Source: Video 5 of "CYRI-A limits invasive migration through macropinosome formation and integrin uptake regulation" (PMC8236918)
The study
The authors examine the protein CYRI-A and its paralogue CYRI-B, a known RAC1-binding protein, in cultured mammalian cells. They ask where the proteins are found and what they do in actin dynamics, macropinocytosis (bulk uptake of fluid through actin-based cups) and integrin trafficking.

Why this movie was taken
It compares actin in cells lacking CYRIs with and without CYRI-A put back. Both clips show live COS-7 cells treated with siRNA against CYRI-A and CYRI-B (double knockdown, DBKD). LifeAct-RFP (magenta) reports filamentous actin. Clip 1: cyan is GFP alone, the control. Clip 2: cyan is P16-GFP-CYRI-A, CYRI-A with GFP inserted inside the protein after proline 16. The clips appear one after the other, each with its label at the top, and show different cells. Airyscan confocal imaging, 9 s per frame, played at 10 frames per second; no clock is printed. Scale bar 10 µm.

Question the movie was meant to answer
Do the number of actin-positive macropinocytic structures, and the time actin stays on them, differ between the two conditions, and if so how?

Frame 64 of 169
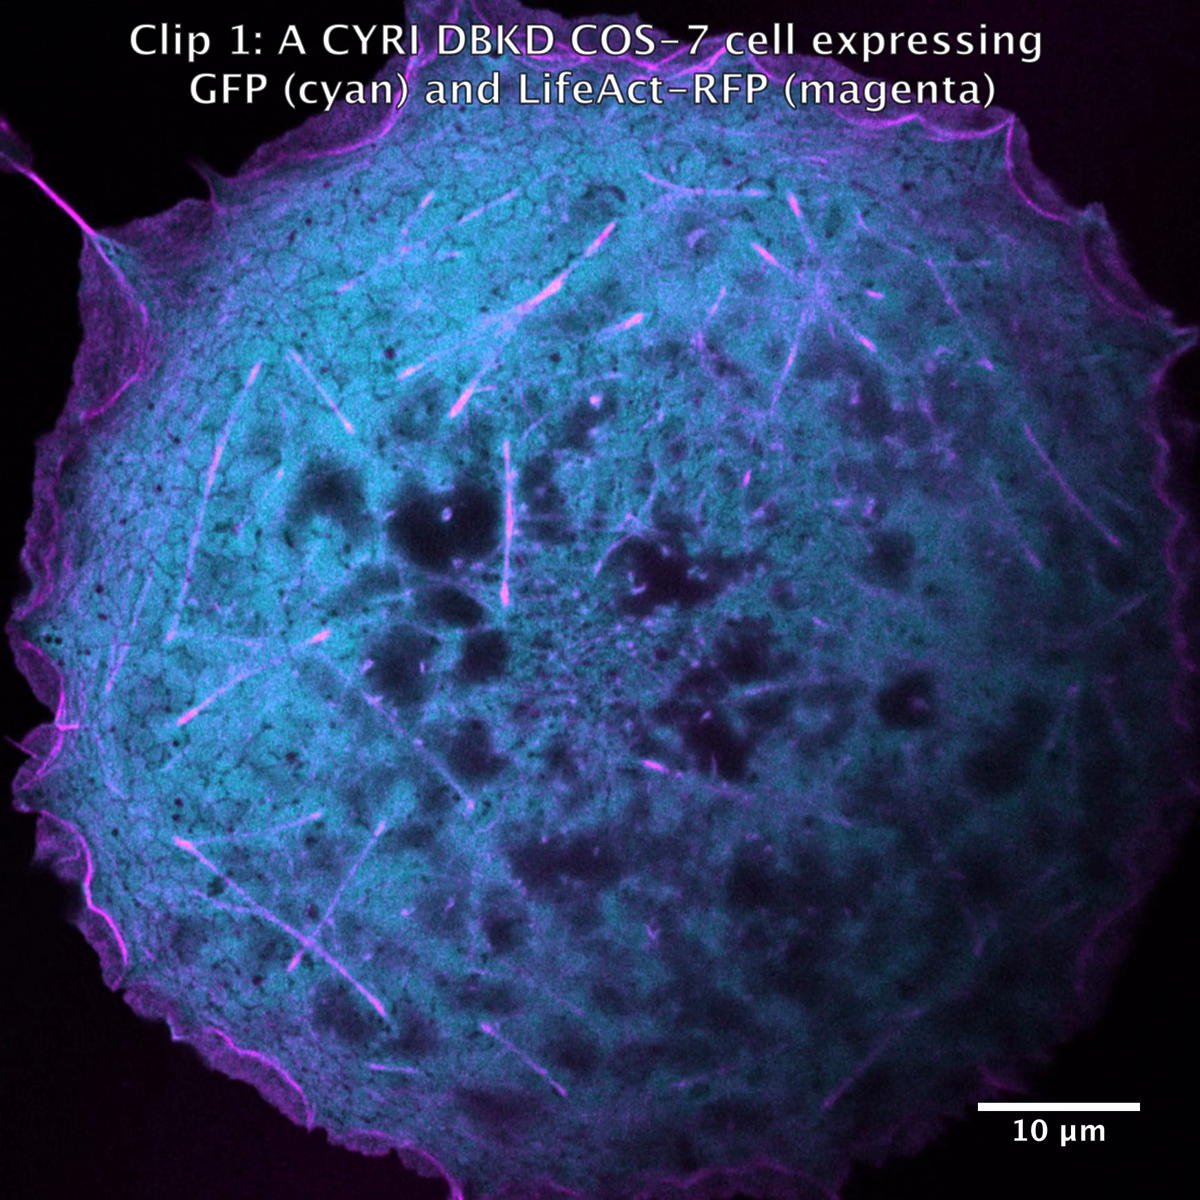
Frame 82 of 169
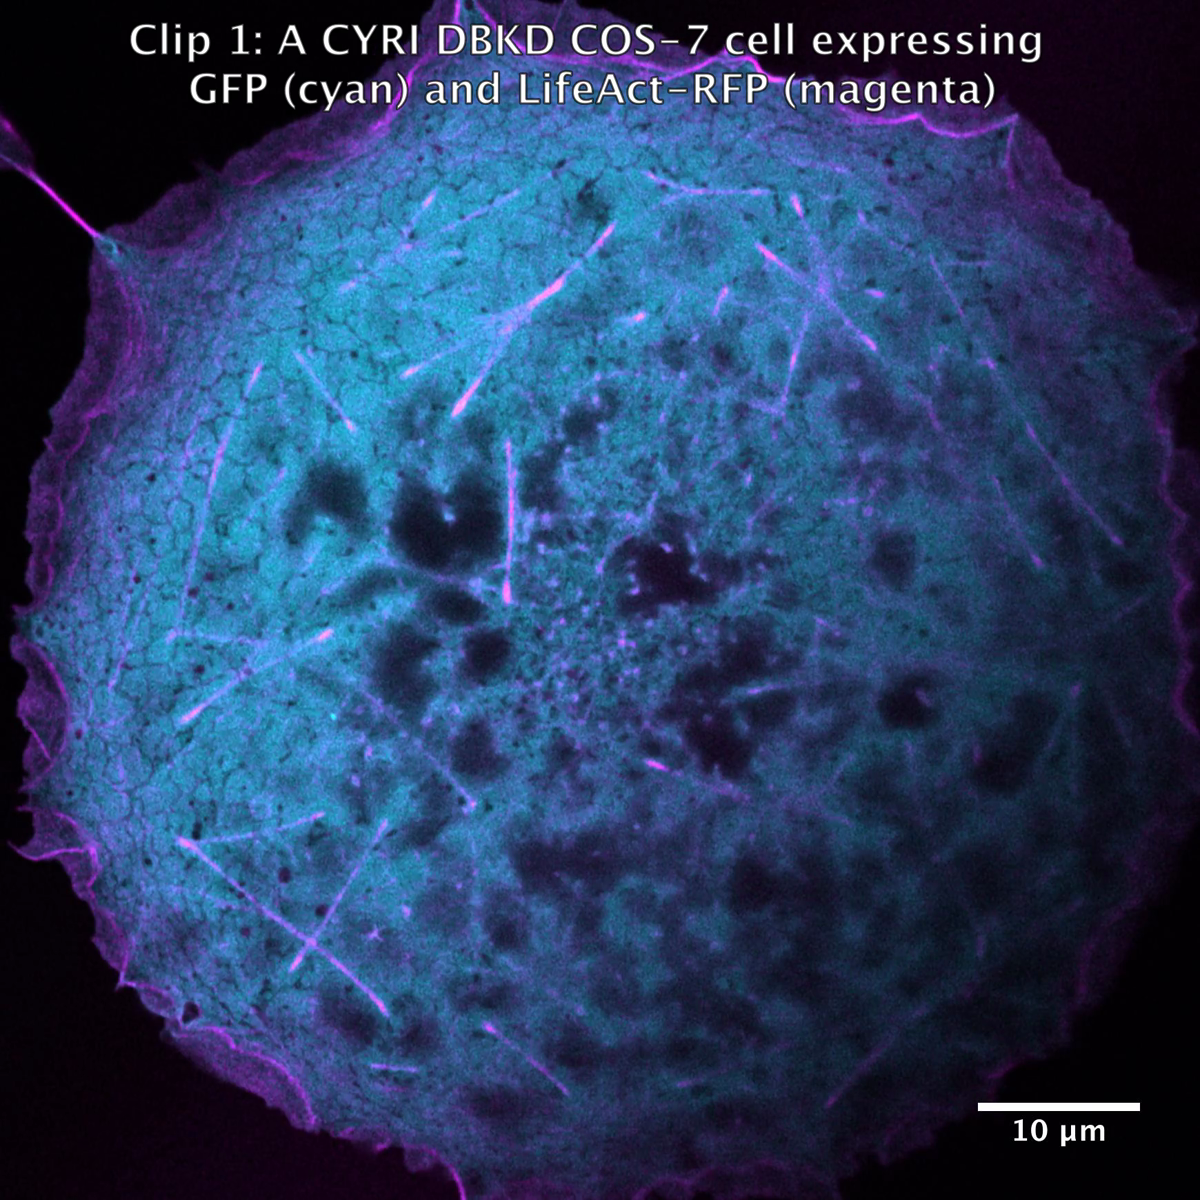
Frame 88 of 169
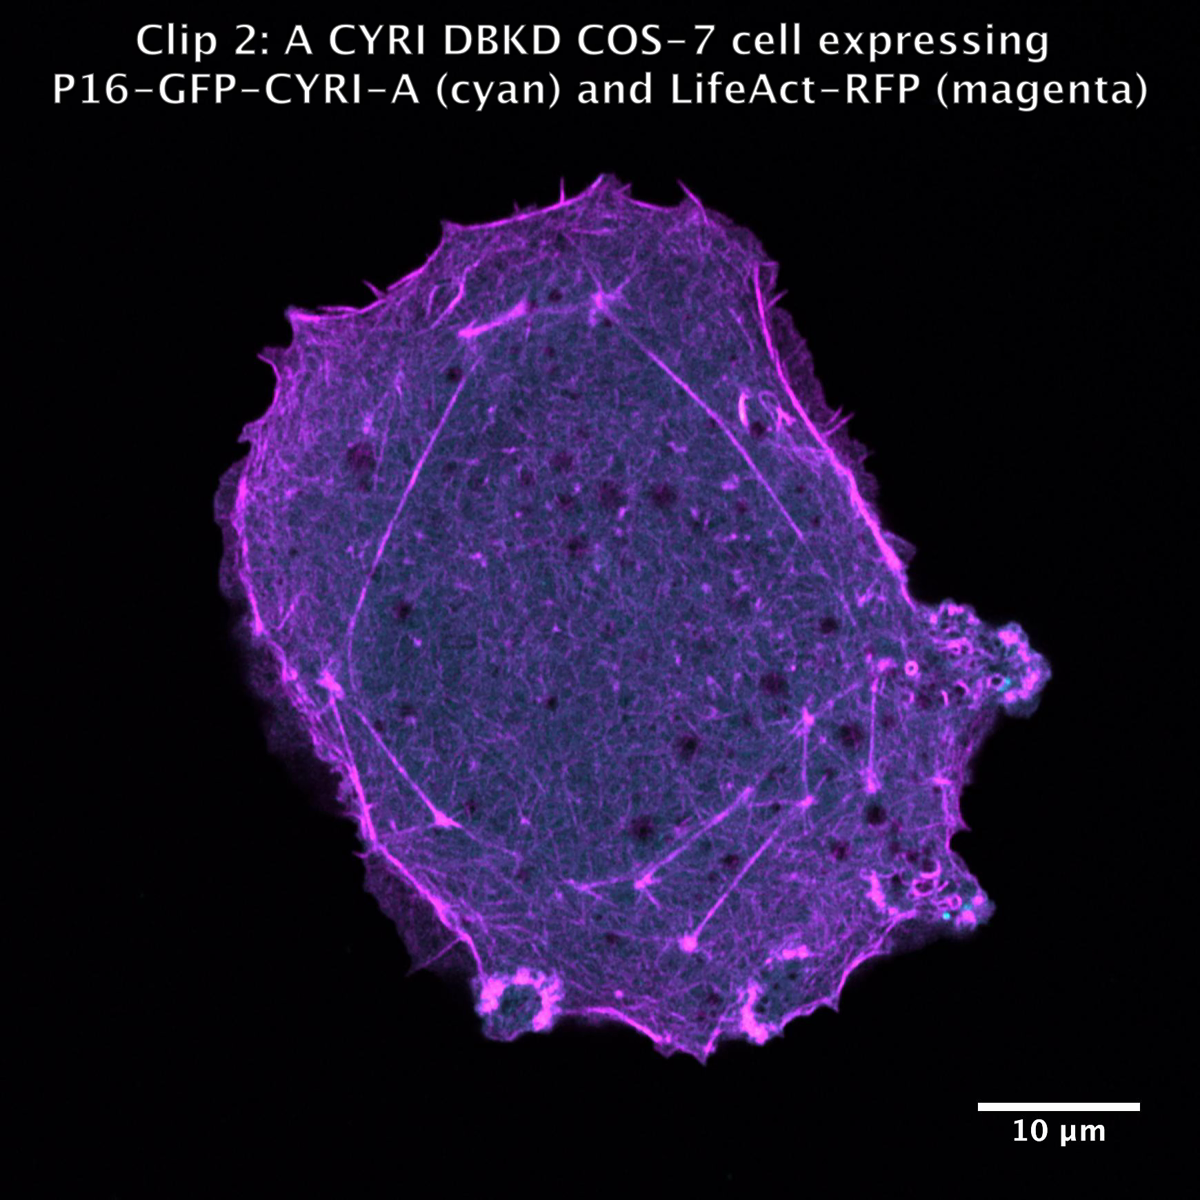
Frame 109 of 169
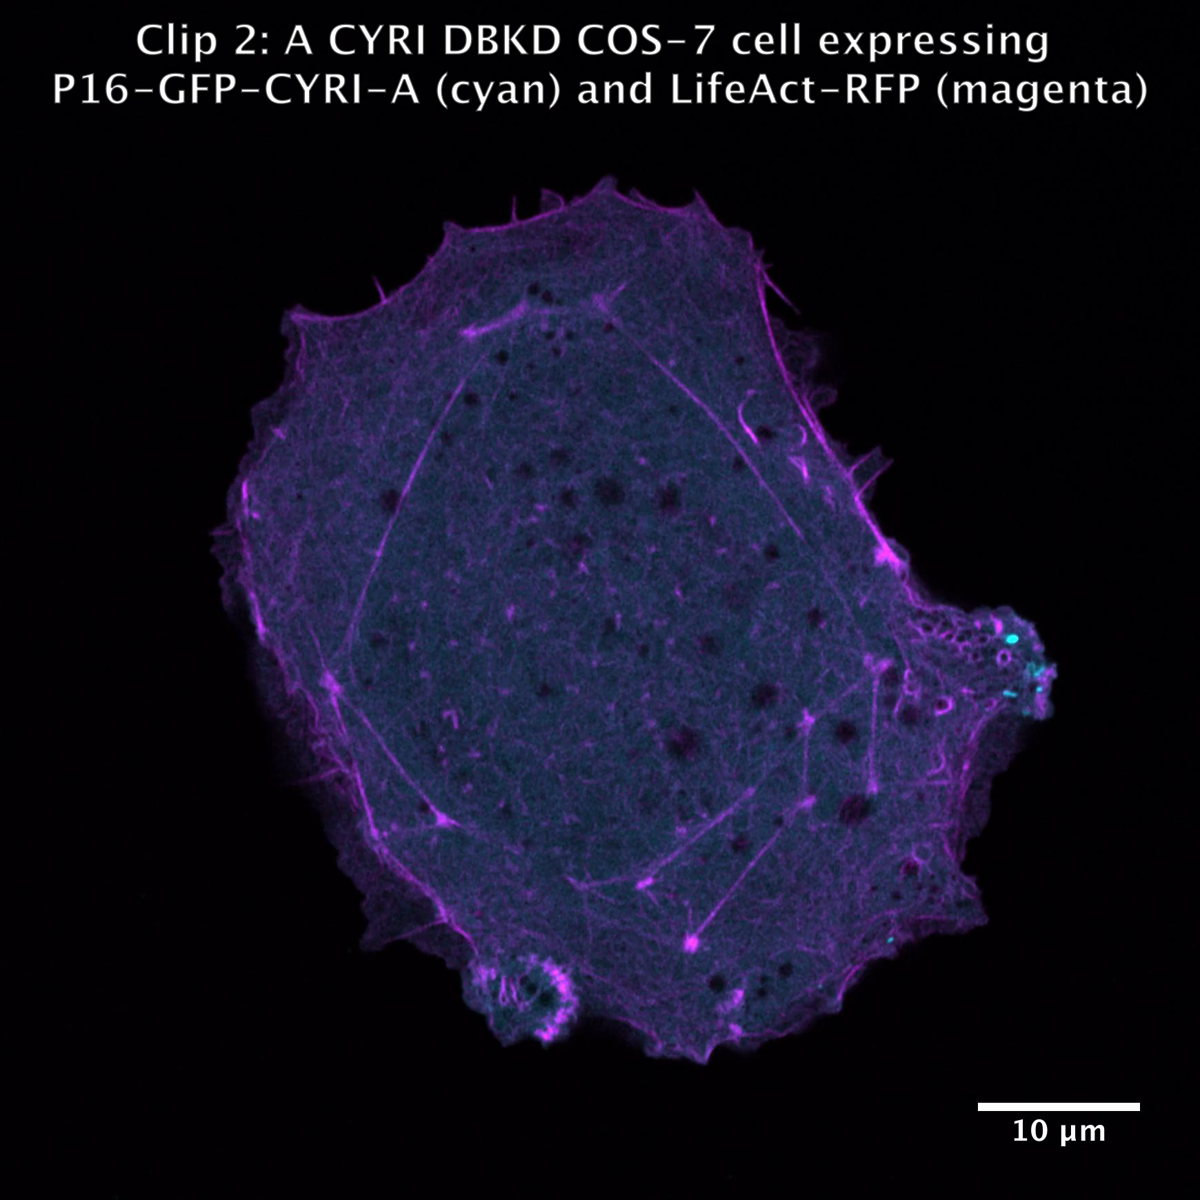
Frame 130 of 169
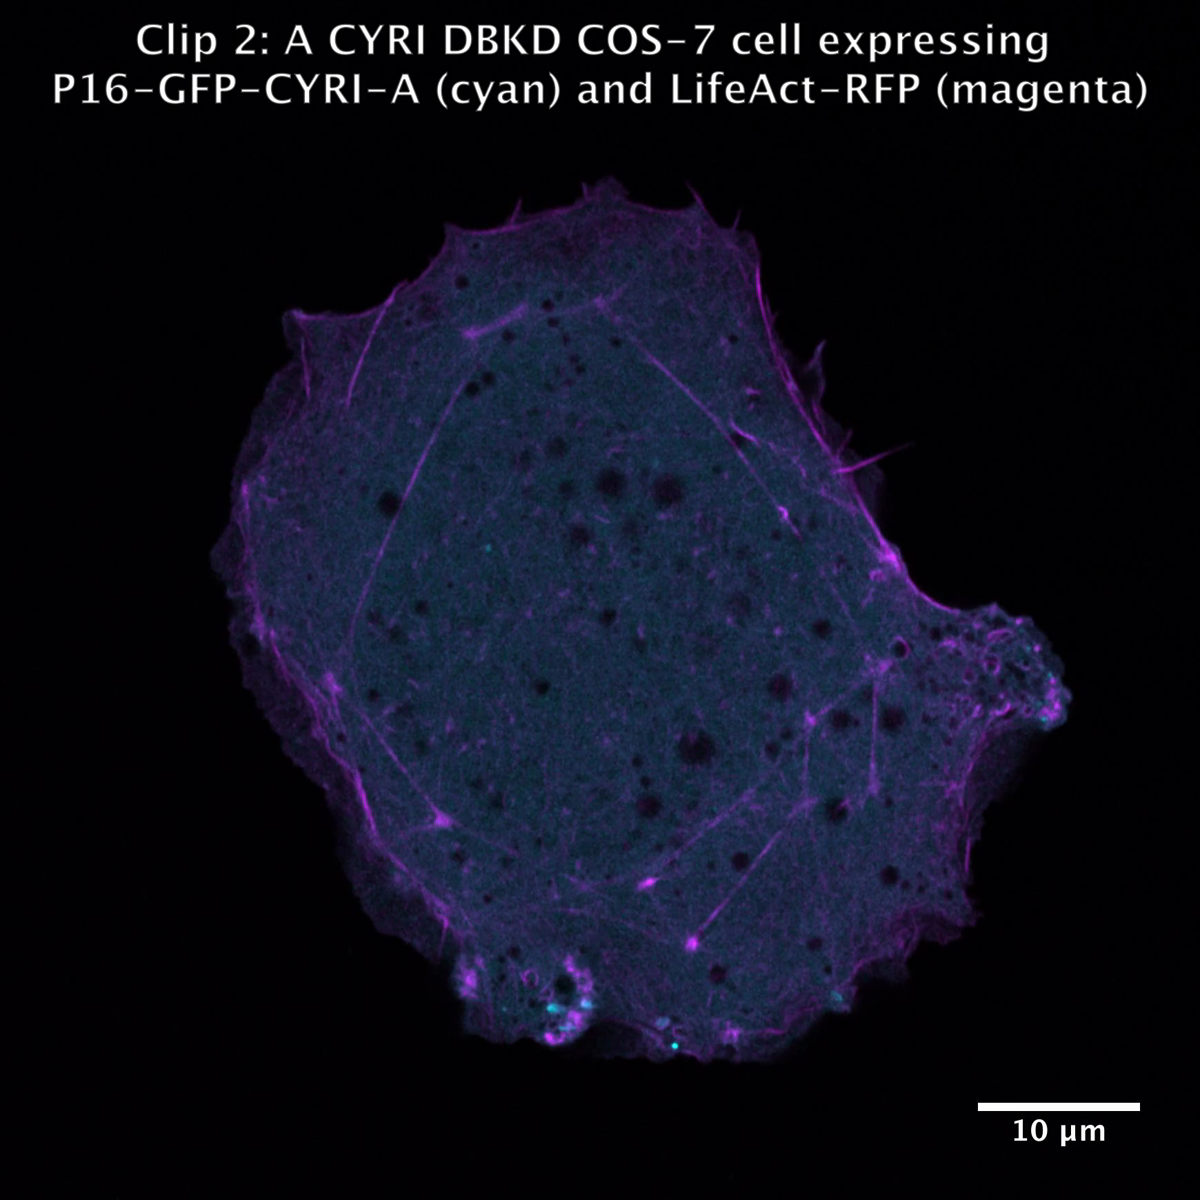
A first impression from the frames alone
CYRI-A peaks on a compartment before its strong actin coat appears. Seen: a compartment just under 1 µm across carries CYRI-A for about 20 s. As CYRI-A leaves, a LifeAct ring rises around it and stays strong for at least 110 s. A smaller ring at the lower protrusion shows the same order. Established: CYRI proteins bind active RAC1 and oppose Scar/WAVE, so actin would be expected to fall after CYRI arrives. Inference: this could be a second actin wave on a new vesicle, perhaps independent of RAC1 or a rebound after CYRI-A leaves. Weak early actin could be hidden under bright CYRI-A.

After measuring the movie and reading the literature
Actin sometimes rises after CYRI-A leaves vesicles
On a few newly formed drinking vesicles, the actin-restraining protein CYRI-A peaks first and a strong actin shell peaks as it leaves, and in one cell of another movie two vesicles gained and lost both proteins more than once.

Macropinosomes form when actin-rich ruffles fold and seal. CYRI-A binds active RAC1 and is thought to switch off actin assembly, so actin should come first and decline once CYRI-A arrives. The source paper reports that order.

The first reader noticed the reverse on two compartments in the rescued cell. Single-channel readings support both. At the lower protrusion CYRI-A is present from frame 94, LifeAct stays low until frame 97 and is clearly higher at frames 98-100 as CYRI-A fades. At the upper tip a 0.9 um compartment is bright with CYRI-A at frame 106, loses it by 108, and keeps a closed LifeAct ring to frame 119. Two cautions: upper LifeAct is already rising at frame 106, so only the order of the peaks is secure, and a nearby CYRI-A disc at frames 101-105 may be the same compartment.

This is not the rule. Of 70 scorable CYRI-A events, 2 had a strong LifeAct ring only afterwards and 8 only before; 59 had neither by a strict and insensitive measure. On average LifeAct is raised before and during CYRI-A and then returns towards control. The average agrees with the authors.

Video 4 clip 2, a cell without knockdown and with larger vesicles, offers a possible reason. One vesicle carries CYRI-A, becomes nearly bare, grows an actin ring lasting over 150 s, regains CYRI-A as actin declines, then gains some actin as CYRI-A leaves. Its neighbour shows about six CYRI-A pulses, roughly 160 s apart, but there actin coincides with or slightly leads CYRI-A, and tracking has gaps. In clip 3 two vesicles lose CYRI-A with no strong ring after. So repeated rounds are seen in two of four vesicles, all but one imperfectly followed or negative.

My inference is that some vesicles pass through more than one round of actin and CYRI-A and that the reader saw a passage between rounds. A single late coat, from another nucleator or the cortical mesh, remains open for the Video 5 compartments; actin coats on newly sealed macropinosomes are described in the Phafin2 study. Tests not available: RAC1 sensor with actin, nucleator markers, closure marker, volumes. I ran no surrogate test for periodicity. Whether the later actin needs RAC1 is therefore untested.

The paper's text does not mention returning actin, and my open-access searches found none for CYRI-A. Actin flashing on phagosomes is a remembered lead I could not check. The evidence is a handful of vesicles in two cells, read from compressed display video.

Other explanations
1. Single sequence: CYRI-A marks closure, then another nucleator or the cortical mesh coats the sealed vesicle. For: the Phafin2 paper describes an actin/FilaminA coat on newly sealed macropinosomes. Against: vesicle V regains CYRI-A after its actin ring. About 0.25; not excluded for the two Video 5 compartments.
2. Neighbouring or out-of-plane structure, focus change, or track swap. For: the 1.2 um jump at f105-106, crowded protrusion, L's tracking gaps and in-phase component. Against: at f106-107 both labels lie on one ring; the lower compartment barely moves; V is seen as a dark lumen between its CYRI-A and actin stages, and its labels change out of phase. About 0.2.
3. Display artefact: compression makes blocky red under saturated cyan, which can hide early actin. It affects the brightest upper spots, less the lower ring or V. Bleaching cannot make a ring rise. About 0.05.
4. RAC1-independent actin: not testable here. Because the paper finds CYRI-A recruitment needs active RAC1, CYRI-A returning to V argues mildly against it (inference).

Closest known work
Nearest on CYRI-A: PMC8236918 (source, opened): same proteins and cells; reports actin first, CYRI-A second, one round. Nearest on the coat: PMC8590015 (Phafin2, passages read): nascent macropinosomes carry a transient Lifeact/FilaminA coat after scission and slip out of it; no CYRI, no return of actin on the same vesicle in the passages read. What is left as new: LifeAct peaking after CYRI-A on the same compartment, and CYRI-A returning after actin (few vesicles). PMC10212538 (CYRI review, passages read): no return of actin in what I read. PMC11219039, PMC7955166 and PMC12111861 seen in search only. Lead from memory, not tested: repeated actin 'flashing' on phagosomes; searches did not return those papers. If right, repeated actin on an internalized compartment is a known kind and only the CYRI-A phase is new.

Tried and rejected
Green-spot detection without unmixing picked up LifeAct rings; replaced in a check. Automatic ring-tracking backwards jumped to edge actin for the lower and later upper cases; the lower case was re-read at fixed positions, the later upper ones were not and are not counted. The idea that the order is general was rejected by the event average. Backward tracking of V locked onto the dark lumen at f136 and f139-142; those ratios are not used, the frame-by-frame montage is. An earlier wording that repeated rounds have a 160 s period is narrowed: it rests on L alone, with tracking gaps; V shows no such period.

